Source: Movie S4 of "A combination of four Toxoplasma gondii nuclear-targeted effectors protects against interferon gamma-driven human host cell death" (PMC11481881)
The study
The authors infect human cells with Toxoplasma tachyzoites, add interferon gamma (IFNγ) after infection, and test how proteins the parasite exports into the host cell affect the outcome for parasite and host. MYR1 is part of the translocon that carries these proteins across the parasitophorous vacuole membrane.

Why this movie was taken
It is one of four live-imaging conditions (with or without IFNγ, with or without Compound 1). Human foreskin fibroblasts (HFFs) were infected with type I RH Δmyr1 parasites expressing mCherry (red). At 4 h after infection IFNγ (100 U/mL) and Compound 1 (5 µM), an inhibitor of parasite protein kinase G, which is needed for egress, were added. SYTOX green is a live-dead stain that labels nuclei of cells with permeable membranes. Single panel, brightfield plus fluorescence, 10x objective, one frame every 10 min; the printed clock (hours post infection) runs from 5 h to 62.5 h. Scale bar length is not stated for the movie.

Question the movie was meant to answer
What happens over time to the parasites and the infected host cells when IFNγ is present and parasite egress is chemically targeted?

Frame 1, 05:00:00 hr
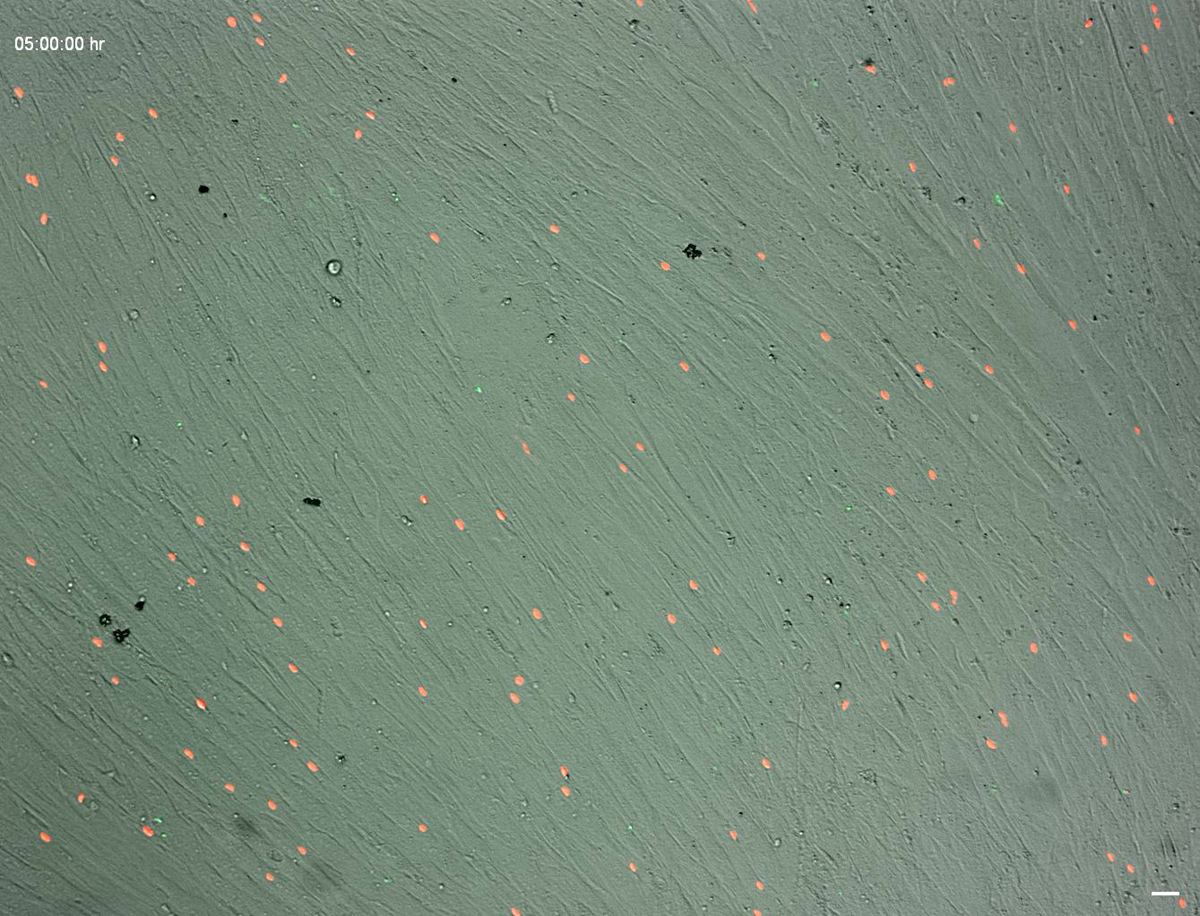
A confluent sheet of human fibroblasts is hosting *Toxoplasma* at an early stage, with almost every infection still a single small mCherry-positive body, one or perhaps two tachyzoites, scattered among host cells that mostly look uninfected. In human fibroblasts generally, each tachyzoite lives inside a parasitophorous vacuole, divides in two roughly every 6 to 8 hours, and after about two days activates protein kinase G, which drives microneme secretion and motility so that the progeny break out and invade neighbours. Compound 1 should block that exit and reinvasion.

IFNγ normally acts through STAT1 to induce antiparasitic genes. Wild-type parasites blunt this by exporting effectors such as TgIST to the host nucleus, but without MYR1 these effectors stay in the vacuole, so the hosts should be able to respond even though they were infected first. The experiment therefore asks whether parasites stop growing, and whether host cells die even when parasites cannot actively leave.

At 5 h, one hour after treatment, the fibroblasts are flat, elongated and aligned, with no visible gaps. SYTOX marks only tiny specks, probably debris, and no clear host nuclei, so membranes appear intact. One hour is probably too short for IFNγ-induced proteins to have had visible effects.

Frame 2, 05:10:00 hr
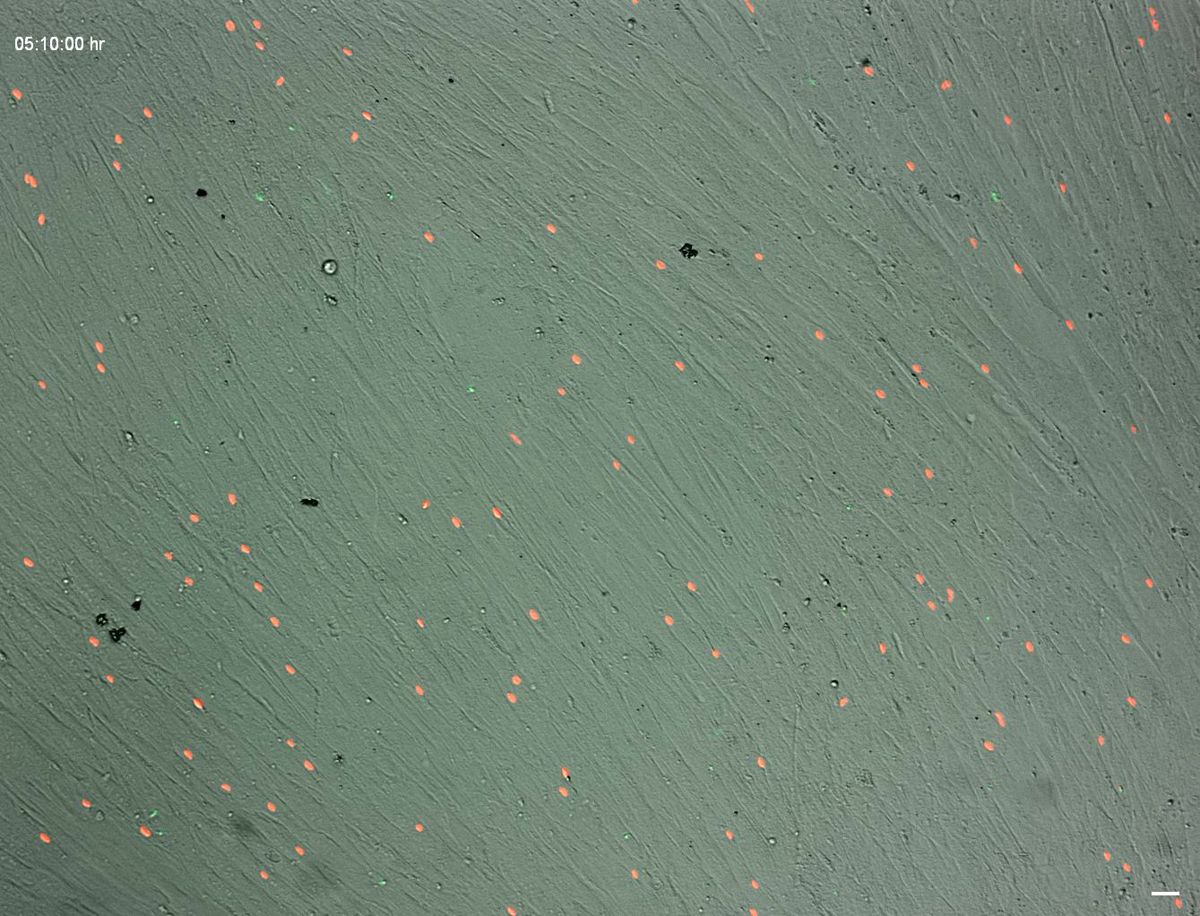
Neither the infection nor the host layer has visibly progressed in these ten minutes. The parasites remain small, separate mCherry bodies in the same neighbourhoods, with no convincing division, loss or new invasion, as expected when one division cycle takes several hours. Most keep their places relative to the surrounding fibroblasts once the slight drift of the whole field is discounted.

A few, including a small group near the middle of the sheet, shift a short way along the long axis of the fibroblasts, some in opposite directions. Their hosts are probably carrying the vacuoles as they creep or move their cytoplasm. Gliding tachyzoites typically cover about a micrometre or more per second, and Compound 1 should suppress that motility, so active parasite movement is less likely.

The fibroblasts stay spread and aligned, and SYTOX still marks only specks rather than nuclei. Any early IFNγ signalling has therefore not yet caused detectable loss of host membrane integrity.

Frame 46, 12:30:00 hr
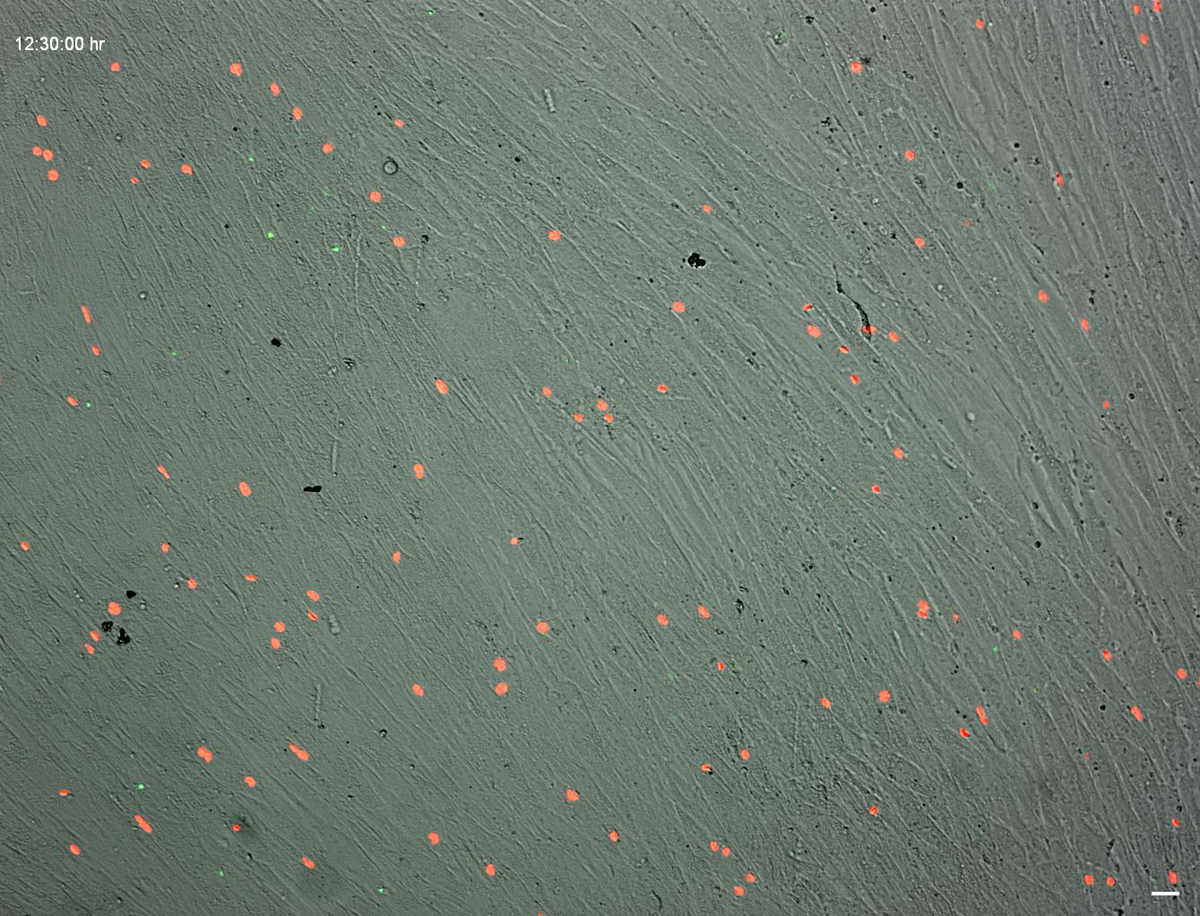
Many parasites have kept growing through the first 8.5 hours of IFNγ and Compound 1, but unevenly. Numerous mCherry bodies are now broader and rounder, with the typical body nearly doubled in area, consistent with vacuoles filling through about one round of division, although individual tachyzoites cannot be resolved. Compound 1 evidently does not prevent this growth, as expected if it mainly blocks egress.

Other parasites stay small, and a few dim. One toward the lower right fades within about two and a half hours and remains faint, so it may be damaged or dying, though a focus change is possible. IFNγ-induced defences, such as IDO1-driven tryptophan depletion in human fibroblasts, could restrict growth, but this movie cannot identify the cause.

Vacuoles shift gradually among their neighbours over hours, supporting passive transport by their hosts. No burst of dispersing parasites is evident. Right of centre, a thin cell appears to have contracted at 12:10 into a dark strand against a vacuole; it still excludes SYTOX and could be a first collapsing host or an uninfected neighbour. Otherwise the sheet remains continuous without clear SYTOX-positive nuclei, so no host membrane has visibly failed.

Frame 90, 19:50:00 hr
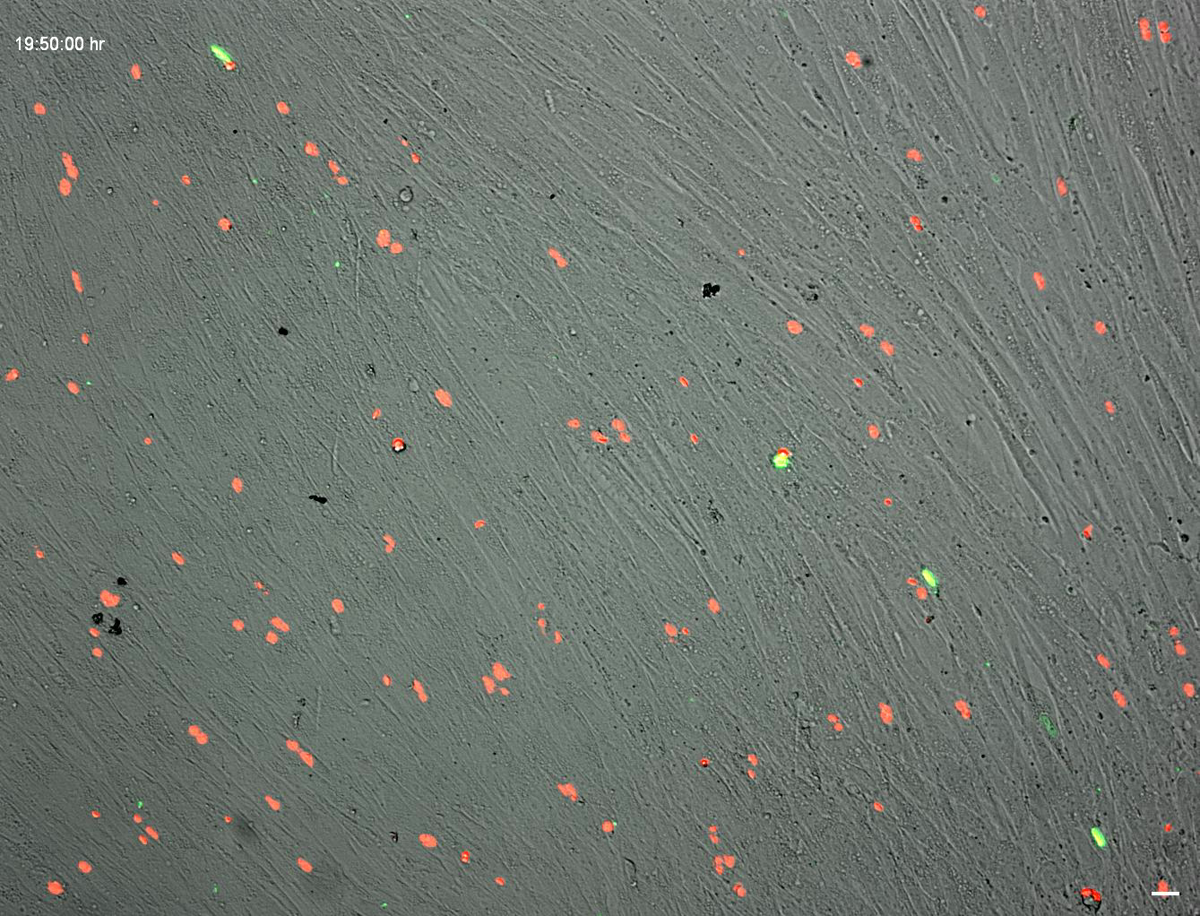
A small fraction of infected fibroblasts is now dying, while most hosts and vacuoles persist. The first host nucleus takes up SYTOX faintly from 13:00 and brightly by 13:40, beside a parasite cluster. The second follows at 14:10, and there the parasite fails first: the faint mCherry body at the lower right vanishes between 13:40 and 13:50, and SYTOX marks its place by 14:10. Two more nuclei near parasites stain from 18:10, one weak at first and bright by 19:50.

That last nucleus belongs to a contracted, rounded cell, and an infected host at the lower edge has been pulling in since 19:10 while still excluding SYTOX. Some hosts therefore collapse before their membranes leak, whereas the other three dead cells keep elongated nuclei. Left of centre, a vacuole has condensed since 17:10 into a refractile ball about half as wide as a rounded fibroblast, so it is probably altered parasites or a shed fragment rather than a whole collapsed host. The death pathway remains unknown.

Beside the first dead nucleus, mCherry-positive parasites stay clustered for six hours, which argues against dispersal by active egress and fits Compound 1 block. IFNγ signalling unchecked by exported effectors is a plausible driver of death. Surviving vacuoles have become lobed or paired and typical body area has nearly tripled since 5:00; it grows about as much in the companion movie with Compound 1 alone, so restriction is not yet evident overall.

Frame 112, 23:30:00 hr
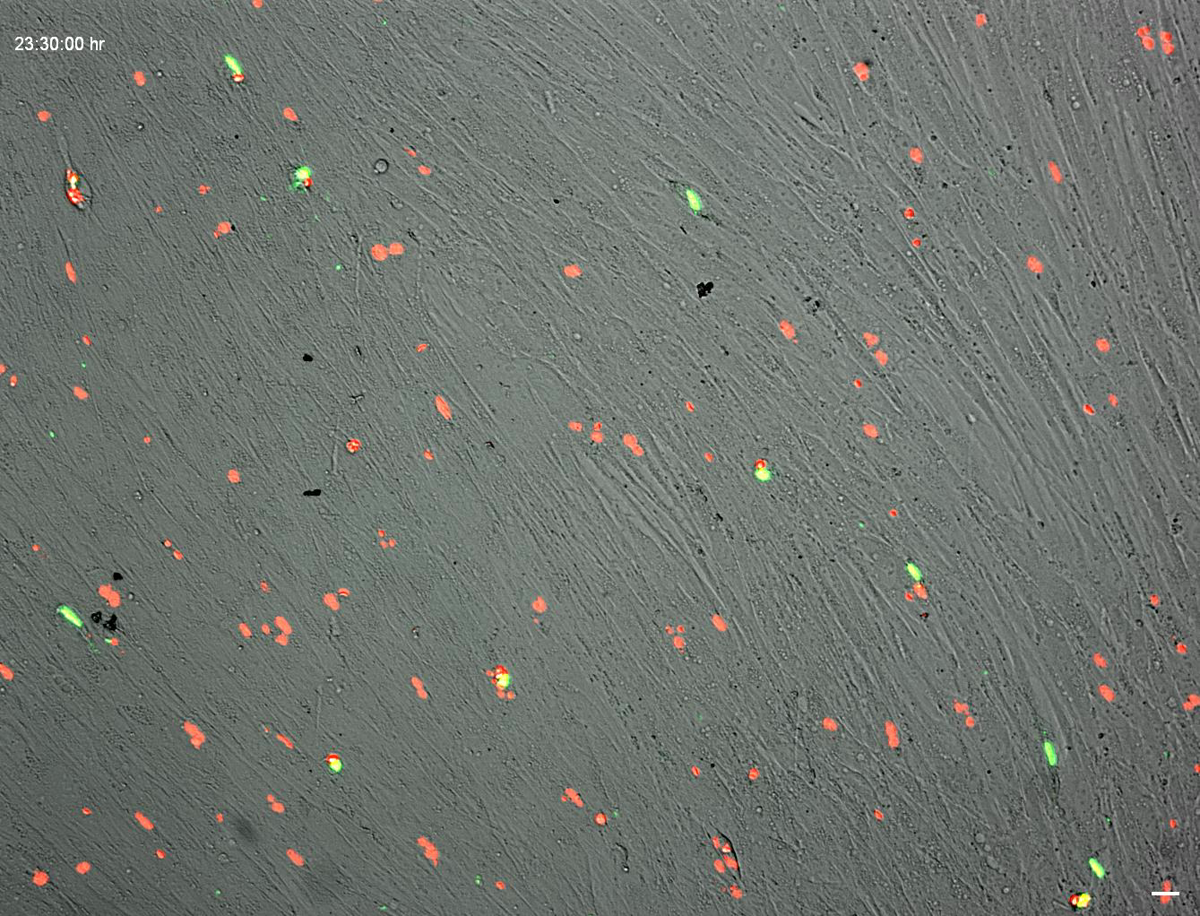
Host death is accelerating and remains confined to scattered cells: about seven more nuclei become SYTOX-positive in under four hours, up from four. Several infected fibroblasts share a sequence. The cell pulls in around its vacuoles, then its membrane leaks: one in the upper left and one in the lower centre contract by 21:40 and take up SYTOX by 22:00. Another at the left contracts by 22:50 and shows only a trace by 23:30, and one near the bottom has just collapsed. Contraction can therefore precede leakage by under an hour.

Other nuclei light up while still elongated; two have no obvious mCherry parasite nearby, so they may be bystanders or hosts whose parasites faded. Parasites in collapsed cells stay clumped, again without signs of active egress. In other work, exported TgIST and TgNSM together block IFNγ-driven necroptosis in human fibroblasts [PMC10128063]; their retention here could contribute, but these images cannot identify the pathway.

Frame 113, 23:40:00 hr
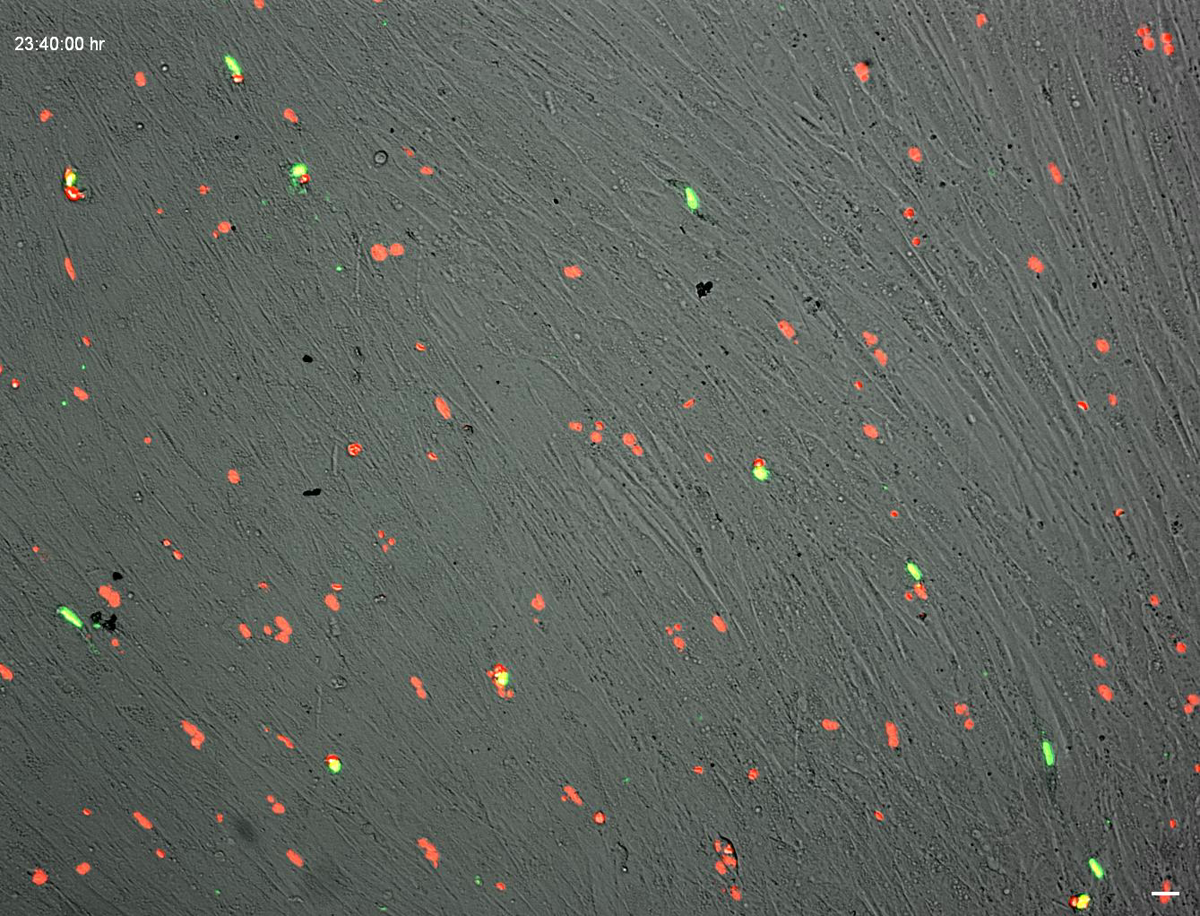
The infected fibroblast at the left that had collapsed by 22:50 is now losing its membrane barrier. Its SYTOX signal, only a small patch ten minutes ago, has become a brighter, more compact nuclear signal, so dye is reaching its DNA. The cell has shrunk further, pulling in the tapered end that still stretched away from its body. Leakage therefore follows visible collapse by roughly 40 to 50 minutes and then advances within minutes, probably as a failing plasma membrane lets dye flood in.

Its parasites are packed more tightly against the nucleus and have not scattered, so the shrinking host is probably compressing them; whether they are still alive cannot be judged from mCherry alone.

The fibroblast that had just collapsed near the bottom is rounder but still excludes SYTOX, supporting contraction before leakage. Elsewhere, the vacuoles and surrounding sheet are essentially unchanged. One small mCherry body newly visible toward the right edge is a single refractile crescent with no emptied vacuole or dying host beside it. A similar crescent not far away has been hopping and turning between time points since 23:10, so both are probably loose parasites lying on the sheet, and not evidence of egress.

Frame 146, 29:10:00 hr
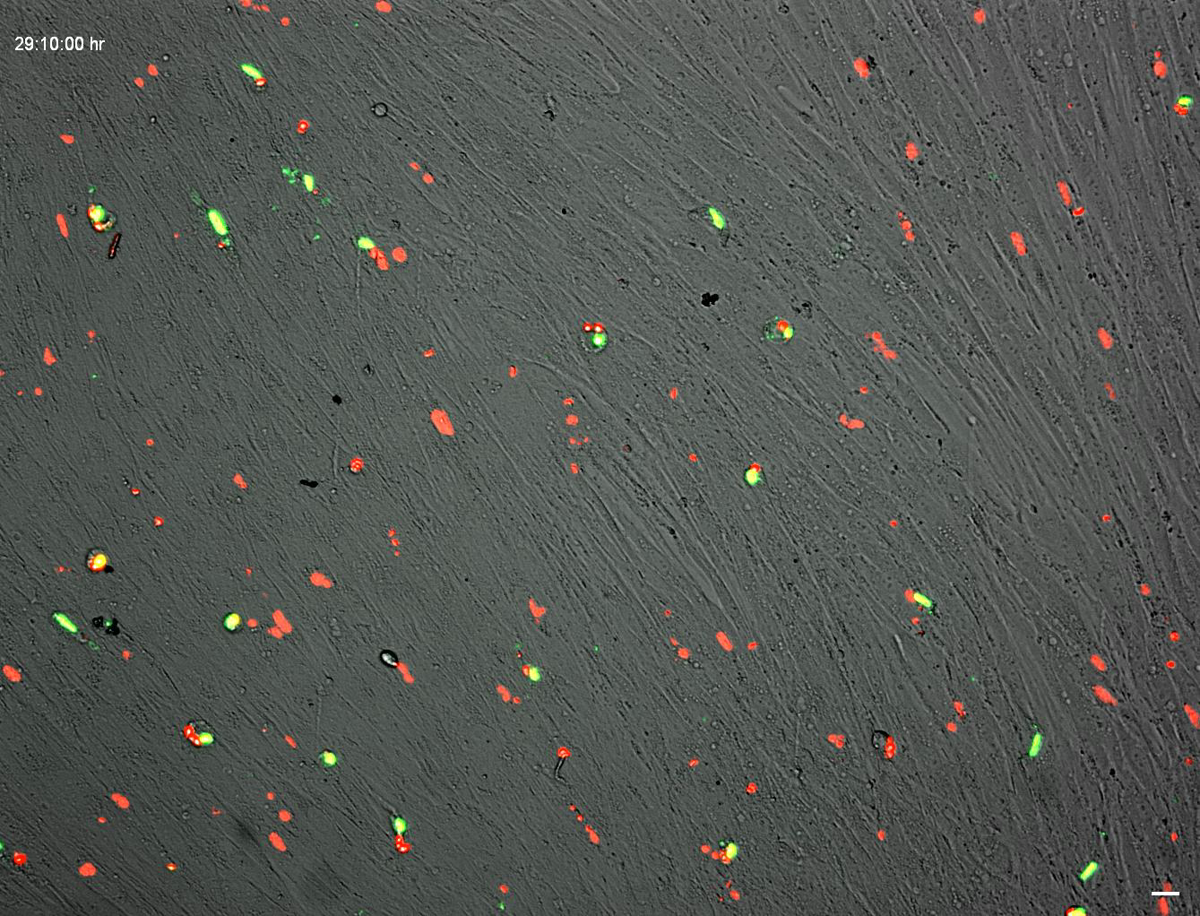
Infected fibroblasts keep dying one by one while the rest of the sheet stays intact. About eleven more nuclei become SYTOX-positive in 5.5 hours, roughly two per hour, so death is continuing at the pace reached by 23:30 rather than still accelerating.

The sequence of collapse then leakage recurs. The host near the bottom takes up SYTOX by 24:10. At the left, one host contracts by 26:20 and is stained by 26:50; two others nearby have pulled in by 28:20 and leak by 28:50. Two central hosts show a further step: one draws into a dark spindle by 27:30 and the other contracts by 27:50, then both balloon by 28:20 into pale spheres around SYTOX-positive nuclei. Swelling after contraction suggests a lytic end, although apoptotic cells can also swell when they finally rupture.

Other hosts leak while still spread. In the upper left, one admits SYTOX at 23:50, and in the same ten minutes its large vacuole loses most of its mCherry, so parasite loss and host leakage can coincide. Parasites in collapsed hosts mostly stay with them, again arguing against active egress. A few vacuoles enlarge in living hosts, but total mCherry area stops rising at about 26 h.

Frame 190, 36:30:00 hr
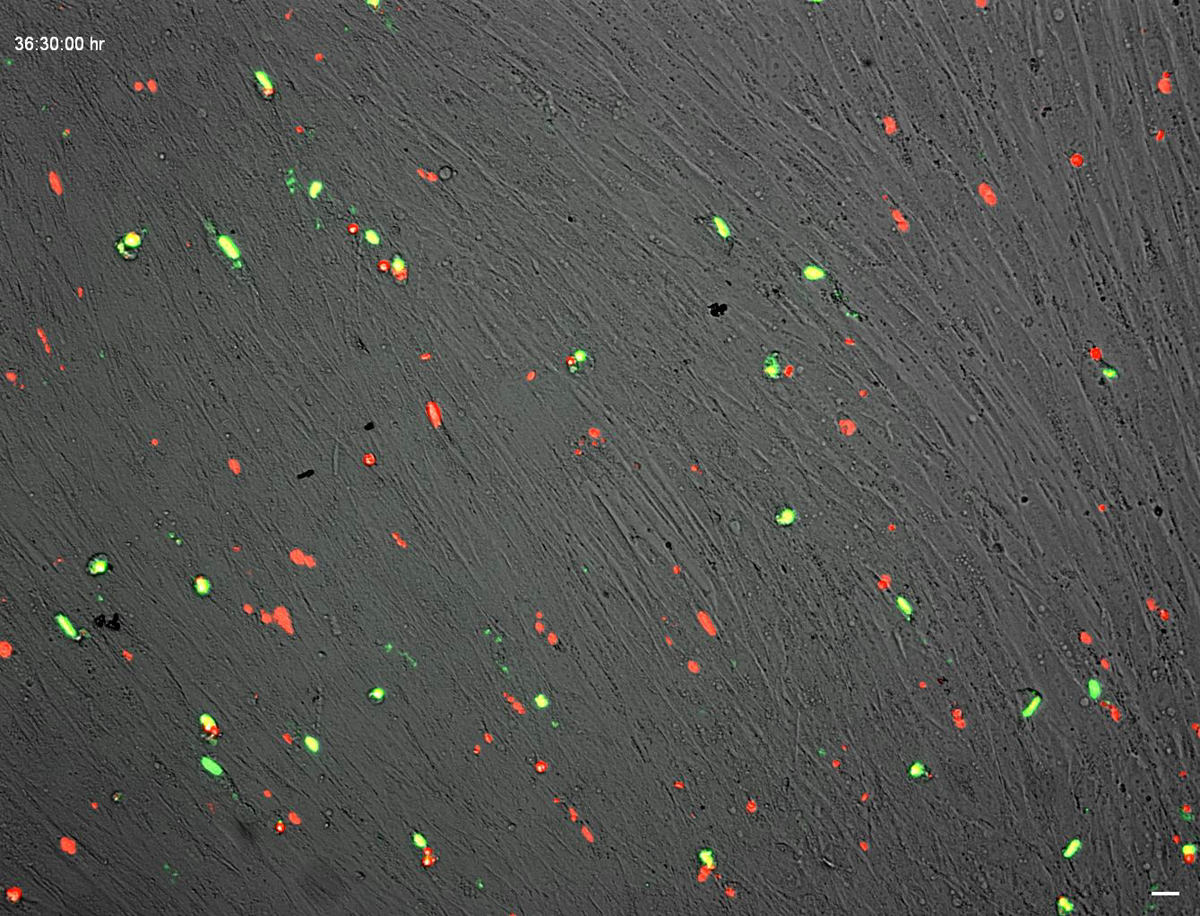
Host killing continues but no longer at a steady pace. About ten more nuclei admit SYTOX in just over seven hours. Most do so by 31:40, few in the next several hours, then about three between 34:40 and 36:30. The most vulnerable hosts may already have died, though the counts are small.

Contraction again precedes leakage: an infected host at the right pulls in by 34:10 and leaks by 35:20, and one in the upper left is contracted by 34:30 and leaks by 35:40. Others leak while still spread, including a lower-left nucleus without an obvious parasite.

Parasites trapped in dead hosts often vanish in place. In the lower right, the host that leaked by 29:50 keeps bright mCherry for five hours, then loses nearly all of it between 34:50 and 35:50. Across the field, total mCherry area falls by about a quarter, and no burst of new infections follows, so these parasites probably die or leak mCherry, although detachment is possible. Persisting vacuoles mostly stay small, and the surrounding fibroblasts still form a continuous sheet.

